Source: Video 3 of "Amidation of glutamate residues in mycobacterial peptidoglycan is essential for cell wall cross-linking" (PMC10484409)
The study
The authors ask what the enzyme pair MurT-GatD, which modifies a cell wall (peptidoglycan) precursor, does in Mycobacterium smegmatis. They lower its expression with CRISPR interference (CRISPRi), switched on by the drug ATc, and film live bacteria in a microfluidic device.

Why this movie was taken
From the file order it is one of the control movies (S3 to S6), showing the CRISPRi-MurT-GatD strain without ATc, so MurT-GatD is still made. The file has no caption or treatment label, so the condition is inferred. Cells were labelled in turn with two fluorescent D-amino acids that are built into the wall: TADA, expected to be red, then HADA, expected to be blue. The colours are overlaid on a transmitted-light image in a single panel. A blue tint across the background need not be label in cells. Frames are 10 min apart; the printed clock (h:min) runs from 00:00 to 23:20. Scale bar probably 5 µm, as in the paper's figure.

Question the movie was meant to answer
How do these cells grow and divide, and where is the wall label found over time?

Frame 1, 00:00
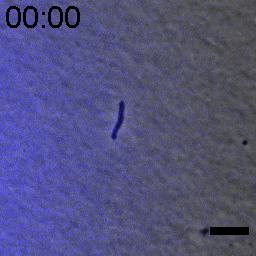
A single *Mycobacterium smegmatis* rod is the founder of whatever lineage will grow here. It is gently curved and about 5 µm long if the scale bar is 5 µm, within the normal range for this species, with no visible septum or constriction, so it is probably between divisions.

Its shape depends on peptidoglycan, a mesh of glycan strands cross-linked by short peptides. From other work, mycobacteria insert new wall mainly just behind the poles, faster at the old pole, and at the septum, rather than along the sidewall. MurT-GatD amidates the D-glutamate of the lipid-linked precursor, which helps the enzymes that cross-link the wall. Here ATc is presumably absent, so the cell should still make MurT-GatD and show normal growth against which depletion can be judged.

TADA and HADA enter the peptide stems, so label should mark wall by when it was made or remodelled; later growth should push unlabelled wall in at the poles and dilute it. At this moment no TADA signal is evident. One end of the cell looks slightly richer in HADA, possibly a recently active pole, but the uneven HADA-channel background makes this uncertain. One frame cannot show growth; elongation and division will test whether the cell is viable.

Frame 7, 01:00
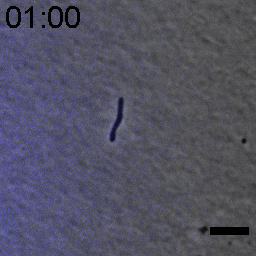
The founder cell is alive and building wall: it lengthens by roughly 15% in this hour, from about 5 to nearly 6 µm, with no obvious change in width. Measured against fixed specks, the end that first looked richer in HADA advances two to three times as far as the other. That fits the uneven polar growth known in mycobacteria and suggests this is the old pole, although a rod sliding along its axis could give the same picture and its ancestry is unknown.

If this pace held, doubling would take about five hours, slower than the roughly three hours usual for this species in rich medium; the cell may still be adjusting to the device. No septum or constriction is visible, so growth is so far running without visible division.

HADA signal fades over the cell, but the background fades too. Such modest growth could dilute it only slightly, so bleaching or loss of free dye probably dominates. TADA remains undetected.

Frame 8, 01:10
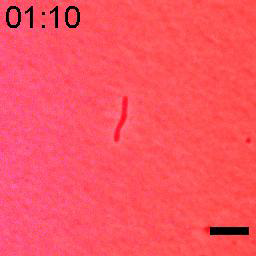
The founder cell is probably now bathed in free TADA: the TADA-channel signal goes from undetectable to flooding the whole field within one 10-minute interval, as expected if labelled medium has just entered the device. A change in exposure or display could look the same. The signal does not yet show incorporation, because the cell stands out mainly as a dark body in transmitted light and nearby debris takes on the same tint, with no pole or midcell site visibly enriched.

If dye is present, wall-remodelling enzymes, mainly L,D-transpeptidases in other mycobacterial work, could be exchanging it into peptide stems. Bound label should become distinguishable once free dye washes out.

Relative to a fixed speck, the cell has barely lengthened, which at the earlier pace is all ten minutes would allow, and no septum shows. If labelling really starts with TADA, the earlier HADA-channel tint was probably background, so its fading should not be read as HADA loss.

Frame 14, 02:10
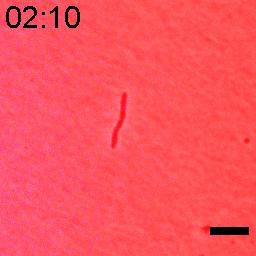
The founder cell keeps elongating and seems to have sped up: its length along the curve goes from about 6 to nearly 7.5 µm, over a fifth in this hour against about 15% in the first. If held, that pace would double it in a little over three hours, close to the usual rate for this species in rich medium. This supports early adjustment to the device, though measurement error on so small a cell is considerable. Relative to fixed specks, one end advances about twice as far as the other, again fitting uneven polar wall insertion, although sliding could contribute.

TADA-channel signal stays field-wide throughout, so the change at 01:10 was sustained. If this is dye, exposure has not visibly slowed growth, and TADA has probably been available to wall laid down during this hour. Pole enrichment still cannot be told from the bath.

HADA-channel signal also rises across the field at 01:50 and falls back by 02:10. A little HADA may have leaked in during the TADA pulse, or illumination may have changed; no binding to the cell is resolved.

No septum or constriction is resolved, so division has not visibly begun.

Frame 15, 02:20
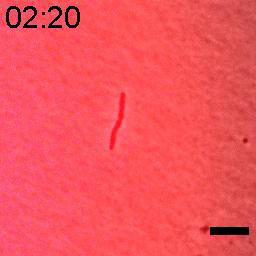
The cell is probably passing out of its TADA pulse, about 70 minutes after the labelled medium seems to have arrived. The field-wide signal drops on the side away from the cell, and the debris there darkens. A small dye would diffuse across this field in about a second, so the gradient is unlikely to be a real concentration front. More likely the bath is falling everywhere and uneven illumination shows it first where the light is weakest.

The founder cell shows no measurable gain in TADA-channel signal over the previous frame. Both the cell and the bath around it still sit at or near the display maximum, so TADA bound in peptidoglycan and TADA in the medium cannot yet be told apart, and any enrichment at the poles would be hidden. If label is in the wall, it should emerge as the bath falls further.

Length changes by only about 2–3%, within measurement error but compatible with the earlier pace. No septum or constriction is visible.

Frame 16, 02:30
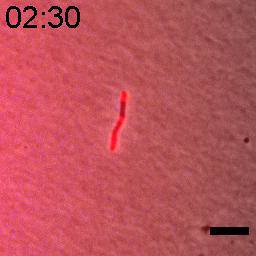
The founder cell has TADA bound in its wall, and the pattern is now patchy. As the free dye falls, one pole keeps a labelled cap of roughly 1.3 µm. Next to it is a darker, poorly labelled stretch of about 2 µm, and the rest, from near midcell to the other pole, is strongly labelled. The smooth background gradient cannot produce a dark gap between two bright stretches, so the pattern was already there at 02:20 but hidden by the bath and a saturated display.

Labelled ends with a dark stretch between them fit wall insertion near the poles. However, roughly 6 µm is labelled, whereas the cell gained only about 1.5 µm while dye was present. Even allowing for glare, new wall alone falls short; L,D-transpeptidases probably also exchanged TADA into older sidewall. The dark stretch is probably older wall, less remodelled.

The cell lengthens by only a few per cent, partly glare. Label reaching midcell could include an early septum, but no septal band or constriction is resolved.

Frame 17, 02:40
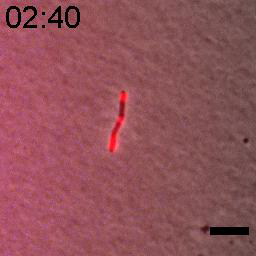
The founder cell's TADA now resolves into three zones: a longer cap of about 2 µm at one pole, a shorter one of about 1.1 µm at the other, and a patch close to midcell. The stretch between the midcell patch and the longer cap has dimmed, so the 02:30 estimate of about 6 µm strongly labelled was too high. Roughly 4 µm, including glare, still exceeds the growth during the pulse, so some exchange into older wall remains likely, but less than I implied.

Unequal caps fit faster insertion at one pole. The midcell patch could be early septal synthesis, though it sits at the bend and no constriction is visible.

Both extreme tips now look darker than the wall behind them. This could be unlabelled wall added since the dye began falling, or inert tip material, since mycobacterial insertion is known to be subpolar. Lengthening dark tips would favour the first. The cell lengthens by only a few per cent.

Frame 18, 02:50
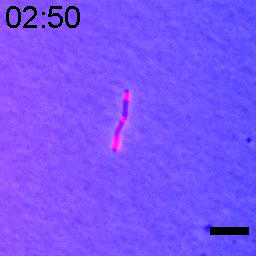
The founder cell has probably entered its HADA pulse: HADA-channel signal floods the field within ten minutes, while the TADA-channel background keeps falling. This matches the expected dye order and strengthens the reading of the 01:10 change as a real TADA pulse, although an exposure or display change remains possible. The flood does not yet show HADA in the wall, since the bath tints cell and debris alike.

The cell retains both TADA caps and the midcell patch as the background falls, as expected for covalently bound label. The patch's persistence still fits early septal synthesis, but no constriction is visible.

The unlabelled tips stand out more clearly, perhaps 0.3–0.5 µm each, though changed contrast prevents claiming that they lengthened. If they are wall made since TADA fell, HADA should next join or adjoin them; inert tips should stay dark, with HADA appearing behind them. The cell lengthens by about 2%, within error.

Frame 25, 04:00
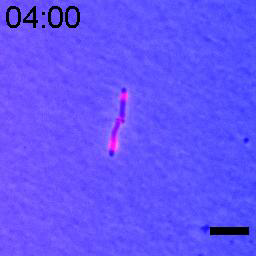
The founder cell has very probably divided. At the TADA-marked midcell the kink sharpens, and from about 03:40 the two halves slip out of line, so their new ends now lie slightly side by side. This supports the earlier guess that the midcell patch was septal wall, made while TADA was present. In other work, mycobacterial daughters part abruptly when stress ruptures the outer wall over a completed septum; ten-minute frames cannot resolve such a break, and the daughters remain in contact.

The TADA-free tips lengthen, to roughly 0.8 µm beyond the longer cap and 0.5 µm beyond the shorter one. That favours new polar wall over wholly inert ends, with the faster growth at the longer-capped pole. HADA in these tips cannot be separated from its bath.

Combined daughter length rises only about 10–13% in 70 minutes, slower than before, perhaps because division or label exposure slows growth. The daughters measure about 4.3 and 5 µm, the longer carrying the faster pole.

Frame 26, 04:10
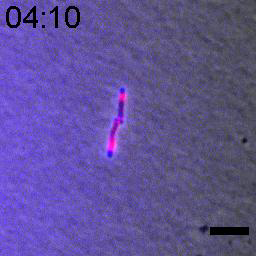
The daughters have very probably built HADA into their outer poles and their new ends. The HADA bath is falling about 80 minutes after it arrived, and as the background and distant debris darken, both outer tips keep a clear HADA signal while the sidewall between cap and junction dims. Because that sidewall lies in almost the same bath as the tips, leftover free dye is an unlikely cause.

HADA lies beyond the TADA caps, so the newer wall is nearer the tip than the older. This passes the test set at 02:50: the tips are mostly wall made after TADA fell, not inert ends. Any inert cap must be too small to resolve here. The HADA tip remains longer at the longer-capped pole, roughly 0.8 against 0.6 µm, fitting its faster growth.

At the junction TADA persists, and HADA there is about as strong as at the outer tips and roughly twice that of the sidewall on either side. Septal wall begun under TADA was therefore probably finished or remodelled into new poles while HADA was present, though the two labels overlap too closely to order. Combined length is unchanged within error, and the daughters remain in contact.

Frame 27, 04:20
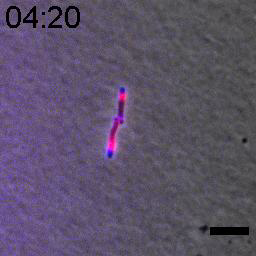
The two daughters hold HADA bound in their walls at the growth sites as the free dye clears further. The background drops sharply in ten minutes, yet both outer tips and the touching new ends keep their HADA signal, which confirms the 04:10 reading that this wall was built during the HADA pulse. At the junction HADA and TADA overlap, and the zone is too small to order the layers.

The sidewalls differ. In the shorter-capped daughter the sidewall behind the cap loses much of its remaining HADA tint, so that tint was probably mostly bath. In the longer-capped daughter the sidewall between cap and junction keeps about a third of the tip's HADA signal and over twice as much TADA as its sister's sidewall. Glare from the cap may add to this, but some label was probably exchanged into older wall there, by L,D-transpeptidases, which in other work insert such dyes into *M. smegmatis* sidewall as well as poles (PMC6191288).

The longer-capped pole advances by perhaps 0.1 µm, near measurement error, and no unlabelled wall is yet visible beyond the HADA. The daughters remain in contact.

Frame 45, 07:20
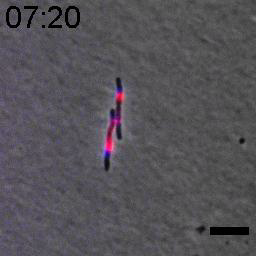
The two daughters now grow as independent cells, inserting unlabelled wall at all four poles. Their new ends extend past each other, which settles the division I called very probable at 04:00. Each HADA zone stays beside its TADA cap, now sealed behind an unlabelled tip, and the caps keep their spacing. Elongation is therefore polar, with no detectable sidewall stretching.

Corrected for drift, the longer-capped daughter extends about 1.6 µm at its outer pole and 1.2 µm at its new pole. The shorter-capped daughter extends about 1.4 and 2.0 µm. Its outer pole is slow until about 05:40, at 0.2–0.3 µm per hour, then runs at 0.6–0.7, while its new pole outpaces it. In other *M. smegmatis* work a pole grows slowly for about three hours after it forms, then switches to about 0.6 µm per hour (PMC6978421). The slow outer pole may thus have been a young pole finishing its lag, whereas the new pole shows no such long lag; one cell cannot settle this.

Both reach nearly 8 µm, from about 4.5 and 5.2, roughly a four-hour doubling pace. That is about the founder's length when it made septal wall, but no new constriction is visible; an unlabelled septum could be hidden.

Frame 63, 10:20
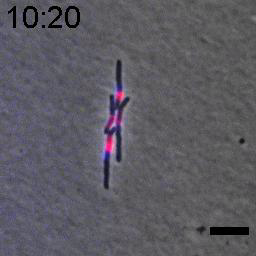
Both daughters divide, giving four cells. The shorter-capped one parts by 08:30 and the longer-capped one by 09:10–09:20, about four and a half to five and a half hours after the founder's division. Each breaks abruptly into a kink between the TADA cap and the former junction, and the fresh ends carry no label, so these septa were built after the dyes cleared. The ends slide past each other and, by 10:20, extend as unlabelled arms, the longest a little over 1 µm. The Y shapes are therefore overlapping sisters, not branching.

Labelled wall is inherited in place: outer cells keep the TADA caps and HADA zones, inner cells the weaker junction label. In the longer-capped lineage the inner cell also takes the moderately labelled sidewall, a TADA stretch of about 2 µm. Caps stay compact while the four earlier poles gain roughly 1.7–2.8 µm. The shorter-capped lineage's inner pole remains fastest, so its departure from old-pole dominance persists.

Division comes at about 10–11 µm and is unequal, roughly 4.6 and 5.8 µm, then 4 and 6.8 µm; the larger cell inherits the faster pole each time.

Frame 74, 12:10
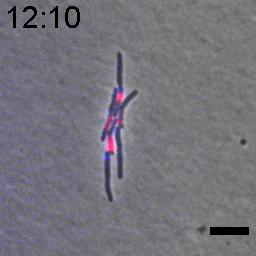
The two larger cells very probably divide again, bringing the microcolony to six. They are the longer-capped outer cell, which breaks sideways by 11:40–11:50, and the inner cell of the shorter-capped lineage, by 12:10. Those are about two and a half and three and a half hours after their last divisions, against roughly five before. Much of the shortening comes from being born larger, since both lengthen at a doubling pace of only about 3.3–4 hours. Both part near 10.5–12 µm, much like their mothers; their two shorter sisters lengthen without a visible break, so size probably influences timing. In other work *M. smegmatis* adds a constant length per cycle, so larger newborns divide sooner (PMC5506092).

In the outer cell the break falls between the TADA cap and HADA zone, so wall from the two pulses passes to different daughters. That zone began as polar wall and now adjoins a new pole, because continued tip growth shifted midcell toward it. The cap keeps its roughly 2 µm length, so the sidewall still shows no stretching.

Division stays unequal, roughly 4.5 and 6 µm in the outer cell, and the larger daughter again carries the faster pole. The inner pole remains fastest, gaining about 2 µm against 1–1.5 µm at the outer poles.

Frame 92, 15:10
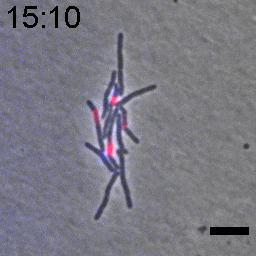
The colony nearly doubles, from six cells to about eleven. The two shorter sisters that had lagged now divide: the longer-capped lineage's inner cell snaps into a kink by 13:10, about four hours after its birth, and the shorter-capped outer cell parts by 14:20–14:30, nearly six hours after its own. This delay still fits size-influenced timing. The two larger cells' daughters also divide, probably in three of four cases; the TADA-capped one, born short, shows no clear break. The HADA-bearing daughter bends sharply by 13:40 at only about 8–9 µm, so neighbours may have bent it before division was complete.

New poles become active quickly. The poles formed by 12:10 now carry roughly 2–2.5 µm of unlabelled wall beyond the TADA cap, the HADA zone and the weak junction label. TADA zones keep about the same length, so growth remains polar. The HADA zone fades, perhaps through bleaching or wall turnover.

Daughters splay apart as elongating cells push on one another; they keep an even width without bulging, consistent with sound wall assembly.

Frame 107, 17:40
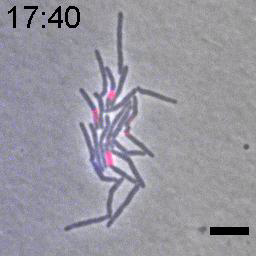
The colony makes another round of divisions, from about eleven cells to roughly twenty; crowding prevents an exact count. This fits a generation time near three hours. The breaks are staggered: one long cell kinks by 16:00, its neighbour and probably the HADA-bearing cell by 16:20, the opposite outermost cell by 16:30, and the side arm by 17:20. Similar birth sizes evidently do not synchronise the lineage.

Cells with free outer ends swing into wide V shapes while their new poles stay close, whereas crowded sisters lie almost parallel. In other work, the outer wall tears on one side first and leaves a hinge, and confinement favours daughters that part without swinging (PMC4999543); here neighbours probably limit the swing.

One weak junction TADA zone now appears split between two daughters, so division can partition old wall. The caps remain compact, while most cells consist of unlabelled wall. HADA keeps fading and is hard to separate from background. Even widths, with no visible bulging or lysis, still suggest sound wall assembly.

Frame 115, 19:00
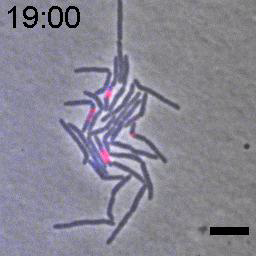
The colony keeps elongating, and several cells divide or begin to. Free-ended cells at its edge lengthen from about 5.2–6.5 to 6.6–8.7 µm, near 30% in 80 minutes, so doubling stays at three to three and a half hours despite crowding.

The cell holding the outer-left TADA zone folds sharply between 18:30 and 18:50, beside that zone. If this is division, the labelled wall passes to the inner daughter and the swinging arm is wholly post-label wall. The cell just above it bends gradually from 18:10 to a right angle by 18:50, perhaps a hinged septum or pushing by neighbours. Beside the HADA-bearing wall, a new end emerges by 18:00–18:10 and sisters slide alongside each other, a clearer sign of division.

The central bundle loosens abruptly around 18:50, probably releasing growth-stored stress, and a kinked chain beside it straightens. Kinks alone therefore do not prove division, so my count of roughly twenty at 17:40 deserves caution. The strong TADA zones still do not stretch.

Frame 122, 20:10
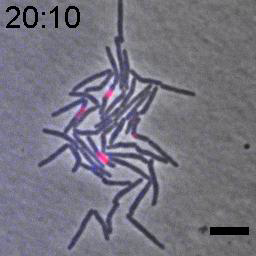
The colony goes through another burst of divisions while staying in exponential growth. The two long cells at its lower edge stay nearly straight until about 19:20, then snap into V shapes by 19:40, at roughly 9–10 µm. Their daughters are again unequal, about 4 and 5.6 µm in one and 4.8 and 6 µm in the other, and the outer daughter is longer each time. These cells have open space around them, so the abrupt fold probably reflects outer wall tearing over a finished septum and leaving a hinge. Sideways steps in the cell leading away at the top, by 19:50, and in cells above the lower edge suggest further divisions.

Both arms left uncertain at 19:00 fold to acute angles, favouring hinged septa over mere bending; the lower-left arm swings out similarly, but gradually, probably driven by growth.

TADA zones remain compact while unlabelled arms lengthen, so growth is still polar. Widths stay even, with no visible bulging or lysis. Residual HADA is confined to a faint lower-left patch, barely above background.

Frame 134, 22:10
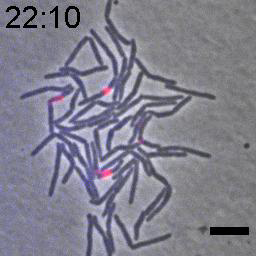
The colony is still growing exponentially. The bottom-edge outer daughter, about 6 µm long at 20:10, bends from about 21:20 and folds by 21:50 into arms totalling roughly 9.5–10 µm at 22:10. It divides less than three hours after its birth, and the long cells still seem to divide soonest. On the upper left, a bowed cell sharpens into a V between 21:10 and 21:50; the bow suggests growth first compressed it between neighbours before a septum probably gave way. On the right, a sideways step already present by 20:30 widens through 21:30 as two sisters slide apart and their new ends overlap.

The brightest TADA zone separates into a small faint piece and a large bright one by 20:50, and a bend then opens between them. Division probably passes through this old cap, sharing its wall unequally. The outer-left TADA zone comes to lie against a fresh fold by 21:50, possibly another division.

The zones do not stretch while unlabelled arms lengthen, so growth remains polar. Even widths and no visible lysis still point to sound wall assembly. HADA is now scarcely detectable.

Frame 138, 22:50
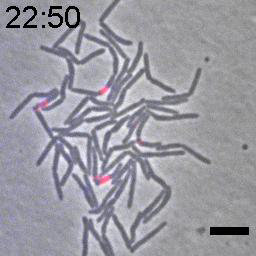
The colony keeps dividing at its edge while growth and release of stored stress rearrange it. On the right, a long outer cell is nearly straight until 22:40, then snaps between 22:40 and 22:50, its outer half swinging through roughly a right angle. It has open space there, so outer wall probably tore over a finished septum, leaving a hinge. At the top and upper left, folds sharpen over tens of minutes, as if daughters already hinged are being pushed apart.

Bending alone still proves little: a kinked cell just below the snapping one straightens by 22:50 as its tip comes free of its neighbours. The curved cell by the outer-left TADA zone likewise swings abruptly alongside that zone after 22:40.

The bottom-edge pair grows about 8% in 40 minutes, somewhat slow but within measurement error. TADA zones stay compact, and the unlabelled arm beside the upper one lengthens slightly, fitting polar growth. Slight HADA may persist beyond that zone, though colour fringing could mimic it. No bulging or lysis is visible.

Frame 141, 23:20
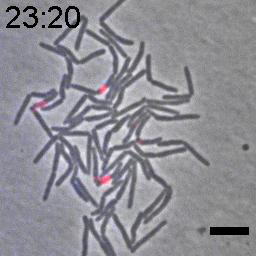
The colony is still growing and probably dividing as the movie ends. The cell that snapped at 22:50 keeps folding, more slowly, past a right angle. Its ends stay joined, as expected if a hinge of outer wall survives the first tear. The outer-left cell's fold sharpens by 23:10, and a formerly straight cell below the brightest TADA zone kinks from about 23:00, probably another division.

On the lower left, two cells lying end to end separate between 23:00 and 23:10 and one slides beside its neighbour, while a bowed cell straightens and swings outward by 23:20, probably releasing stored stress. Free arms near it gain only about 3–5% in this half hour, less than the roughly 10% a doubling near three hours would give. Growth at the edge may be slowing, although the inner end of each arm is hard to fix.

TADA zones stay compact after about 21 hours, so old wall persists without visible stretching while poles build the rest. The faint HADA tint on the lower-left pair is uncertain. Even widths and no visible lysis fit functional MurT-GatD, but only comparison with depleted cells can show its role.

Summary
One *M. smegmatis* rod, presumably still making MurT-GatD, founds a dense microcolony by building wall at its poles and dividing at septa. The founder lengthens from about 5 to 7.5 µm by 02:10. Free TADA is probably present from 01:10 to about 02:20, with a brief HADA-channel rise at 01:50, and marks two unequal polar caps and a midcell patch. HADA, from 02:50 to about 04:10, marks newer tips beyond those caps and the new poles at the junction. The founder very probably divides by 04:00, through the TADA-marked midcell. By 07:20 all four poles carry unlabelled wall, with HADA sealed behind it.

The daughters divide by 08:30–09:20. The colony has about six cells at 12:10, about eleven at 15:10 and roughly twenty at 17:40, so intervals between divisions shorten from about five hours towards three, partly because larger-born cells divide sooner. Sisters often part abruptly into V shapes, probably hinged by torn outer wall. Strong TADA zones stay compact to 23:20, dimming modestly, while HADA almost vanishes. Widths stay even, and no lysis is visible.

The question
The movie answers this partly but well. Cells grow from both poles, often unequally, and divide by septation with abrupt separation (08:30–09:20, 22:40–22:50). Label first marks growth sites: TADA caps and midcell at 02:40, HADA tips and junction at 04:10–04:20. The longer-capped daughter's sidewall also holds some label, probably by exchange into older wall. By 07:20 unlabelled tips lie beyond HADA, and afterwards labelled wall is inherited as compact zones rather than spread along the sidewall (17:40, 23:20).

Glare, free dye and crowding obscure septal layers, the extent of sidewall exchange and exact counts. The missing treatment label leaves the condition inferred, and MurT-GatD's role cannot be judged without depleted cells.

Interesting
1. A new pole outgrew its old sister pole: about 2.0 against 1.4 µm by 07:20, and it stayed fastest to 12:10. The slower pole sped up after about 05:40, from 0.2–0.3 to 0.6–0.7 µm per hour, resembling the lag and switch known for young poles (PMC6978421). Pole age alone may not fix growth rate. The measurement is fairly sure, but it is one lineage. Testing needs many lineages of known ancestry with the polar growth organiser Wag31 (DivIVA) tagged.

2. Old polar wall can later lie at a division site. One break by 12:10 fell between TADA and HADA zones, and another probably split a TADA cap around 20:50. Septum placement may follow current cell geometry rather than wall age. Confidence is moderate; tagged FtsZ or Wag31 filmed with pulse-labelled wall would test it.

3. HADA faded while TADA lasted about 21 hours, and HADA also fades more than TADA in the three sister movies. HADA may bleach faster, or younger wall may lose label through remodelling. The dyes may also enter differently: in other work rhodamine-type (TAMRA) D-amino acids enter mainly by L,D-transpeptidase exchange, coumarin-type ones also through precursors (PMC6191288). The fading is clear, the cause unknown, since dye and wall age differ together. Swapping dye order, varying light exposure and inhibiting L,D-transpeptidases would separate these.

